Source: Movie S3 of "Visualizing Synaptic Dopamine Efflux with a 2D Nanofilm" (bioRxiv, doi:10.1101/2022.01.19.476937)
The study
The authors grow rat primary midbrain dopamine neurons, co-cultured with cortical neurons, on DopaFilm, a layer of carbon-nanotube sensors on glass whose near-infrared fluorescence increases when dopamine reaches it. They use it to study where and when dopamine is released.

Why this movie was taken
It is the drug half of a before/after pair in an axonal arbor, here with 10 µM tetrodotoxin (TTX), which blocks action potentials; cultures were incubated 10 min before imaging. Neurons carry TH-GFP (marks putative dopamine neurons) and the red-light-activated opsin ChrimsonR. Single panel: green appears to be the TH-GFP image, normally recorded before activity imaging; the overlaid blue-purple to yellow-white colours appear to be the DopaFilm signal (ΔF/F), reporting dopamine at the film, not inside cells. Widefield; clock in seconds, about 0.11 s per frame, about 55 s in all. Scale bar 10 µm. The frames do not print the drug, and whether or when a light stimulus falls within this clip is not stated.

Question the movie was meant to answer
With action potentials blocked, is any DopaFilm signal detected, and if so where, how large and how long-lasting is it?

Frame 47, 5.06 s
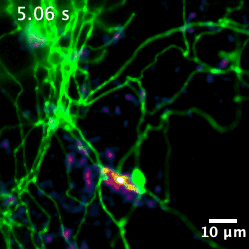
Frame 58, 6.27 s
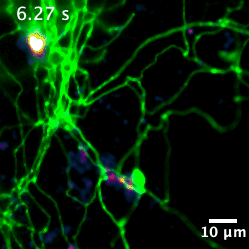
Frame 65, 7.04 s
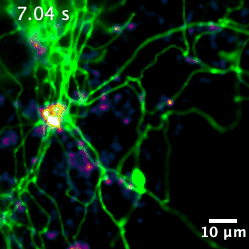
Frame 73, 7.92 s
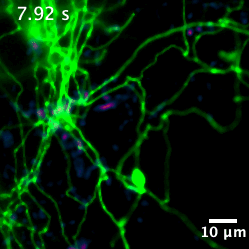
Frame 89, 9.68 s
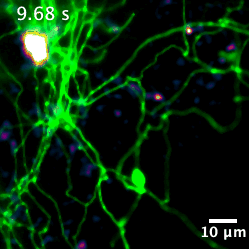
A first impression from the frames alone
Repeated small signals at an identifiable bouton-like swelling. Seen: compact DopaFilm signal appears at or within about 1–1.5 µm of one small GFP swelling at 4.62, 5.06, 6.27, 7.04, 7.81, 7.92, 19.47, 20.35, 49.17 and 50.16 s, mostly without a large halo. This is the clearest pairing in the clip between signal and a visible varicosity. Inference: these could be small, near-quantal spike-independent releases from one bouton, different in kind from the 10–15 µm bursts.

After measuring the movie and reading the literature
Small repeated sensor signals beside one axon swelling
With nerve impulses blocked, one tiny patch of dopamine-sensing film beside a swelling on a nerve fibre lights up about 20 times in 51 seconds, a rate the authors have already published for such sites, and similar patches occur where no labelled fibre is seen.

Dopamine axons can release transmitter without action potentials. The question was whether one small swelling in the TTX movie is a repeating site of such release, different in kind from the large bursts.

Two tests went against a special role for the swelling. Across the field, 125 swellings are no more active than plain neurite (p=0.98), and two spots without any GFP give 13 and 14 events, against 20 at this spot. A third, the amplitude histogram, gives no support for quanta: one and two components fit equally. 

What is there is real. A fixed patch 0.85 µm from the swelling is the third most recurrent spot in the field. It crosses threshold 20 times in 51 s, nine times strongly. Eighteen of 20 events stand out from the surrounding 3-6 µm in the same frame. Most of eight measured events last 0.4-0.9 s. On this neurite the shaft to either side is much quieter. The reader's ten times reduce to about 4-6 episodes, and frame 58 is only neighbouring signal; others were in frames not shown.

The best account is an ordinary TTX-resistant release site: rate and duration agree with the eLife version, 0.29 ± 0.24 per s and 0.74 ± 0.70 s. That the signal comes from this swelling, and is one vesicle per event, is untested. 

The spot is also not clearly independent of the bursts. Its mean signal nearly triples after four junction bursts, as at other points within about 21 µm. Eight of nine strong events fall in 25-frame windows after junction or bundle bursts that cover 42% of the time (p=0.026); for all 20 events the excess is not significant (12 of 20, p=0.069), and the strong-event excess weakens with 20-frame windows (p=0.093). Surround signal explains 30% of the variance, and what remains after bursts is not significant (p about 0.09). Spill-over therefore probably adds to the signal but does not by itself account for the local peaks. A dim, noisy film patch stays possible without raw fluorescence.

S2 shows no comparable baseline events here, but its colour scale seems different, so it is no test. The quiet start of S3 may be partly the running-minimum baseline.

Fig 4 plots this field with ten TTX traces and a pooled histogram; Fig S5 plots a repeating TTX site, which its event times identify as the top-left cluster and which checks my decoding. This swelling is not singled out. Bouton-resolved and TTX-resistant events on the same sensor also appear in a later paper. This is one more example of a reported phenomenon, with an overstated pairing and an unproven quantal reading.

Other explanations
1. Spill-over or shared response to larger bursts 13-20 µm away, on a responsive film patch: about 22% as the main cause. For: the burst coupling above; post-burst rise at all six points tested within about 21 µm of the junction burst (two belong to this spot), but at only 1 of 10 farther ones. Against: 18 of 20 events are locally prominent; once the ring is regressed out the post-burst excess is not significant (p=0.095 junction, 0.086 bundle); the 433 burst was followed by almost nothing for 17 frames. It probably adds to part of the signal.
2. Dim or noisy sensor patch, with ΔF/F enlarged by a low F0: about 18%. For: recurrent spots without GFP, with similar autocorrelation and similar counts. Those spots could instead be unlabelled or dim processes. Against: multi-frame events; only 74th percentile of baseline variation in S2. Not excluded without raw F.
3. Demonstrated quanta, different in kind from the bursts: about 3%. Amplitude mixture BIC is 389.4, 388.2 and 398.6 for one, two and three components; the no-GFP spot (106,107) favours two more strongly (352.1 vs 342.3).
4. Stimulus-locked release: no locked response to the plotted stimuli at about 3, 14.5 and 21.5 s; about 2%.

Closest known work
Nearest, opened: PMC9363124, the published eLife version with the same field and movie (Figure 4-animation 2). Same: small fixed TTX-resistant sites, 0.29 ± 0.24 events per s per site, FWHM 0.74 s, rasters, mixture models, quantal claim. Differs: pooled over NNMF sites; calls events 'temporally uncorrelated'. Its figures could not be viewed, so this spot may be one of its numbered ROIs. What is left as new: only the single-spot description and a tentative link of its strong events to nearby bursts.
PMC13632744, opened: DopaFilm with single-bouton resolution, TTX-resistant events, 34 ± 27% of varicosities active, long-latency signals read as spill-over; mouse cultures, mainly evoked.
Abstract only: PMC11063817 (spontaneous rate differs between boutons; not dopamine), PMC6754207 (RIM-independent spontaneous somatodendritic dopamine release); PMC6465646 (amperometric quanta from cultured midbrain neurons).

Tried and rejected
Splices or repeats (none). GFP-film registration offset: S2 best shift 2-3 px with a flat correlation (0.551 vs 0.541), S3 runs to the search edge; no reliable correction, so a sub-µm offset means little. Swelling-specificity across 125 swellings: none. Local quantal peak: unresolved. Stimulus locking: none. Top-left bursts do not predict the events (25-frame windows: 10 of 20, p=0.31). S2 rate comparison: not valid. I first cited (187,31) as an off-GFP spot (21 events); it is about 1.8 µm from a detected swelling at (184,27), so it is dropped from that argument. I first called frames 298 and 452-456 isolated; they fall in burst windows. (79,143) was the signal peak, not the GFP centre.

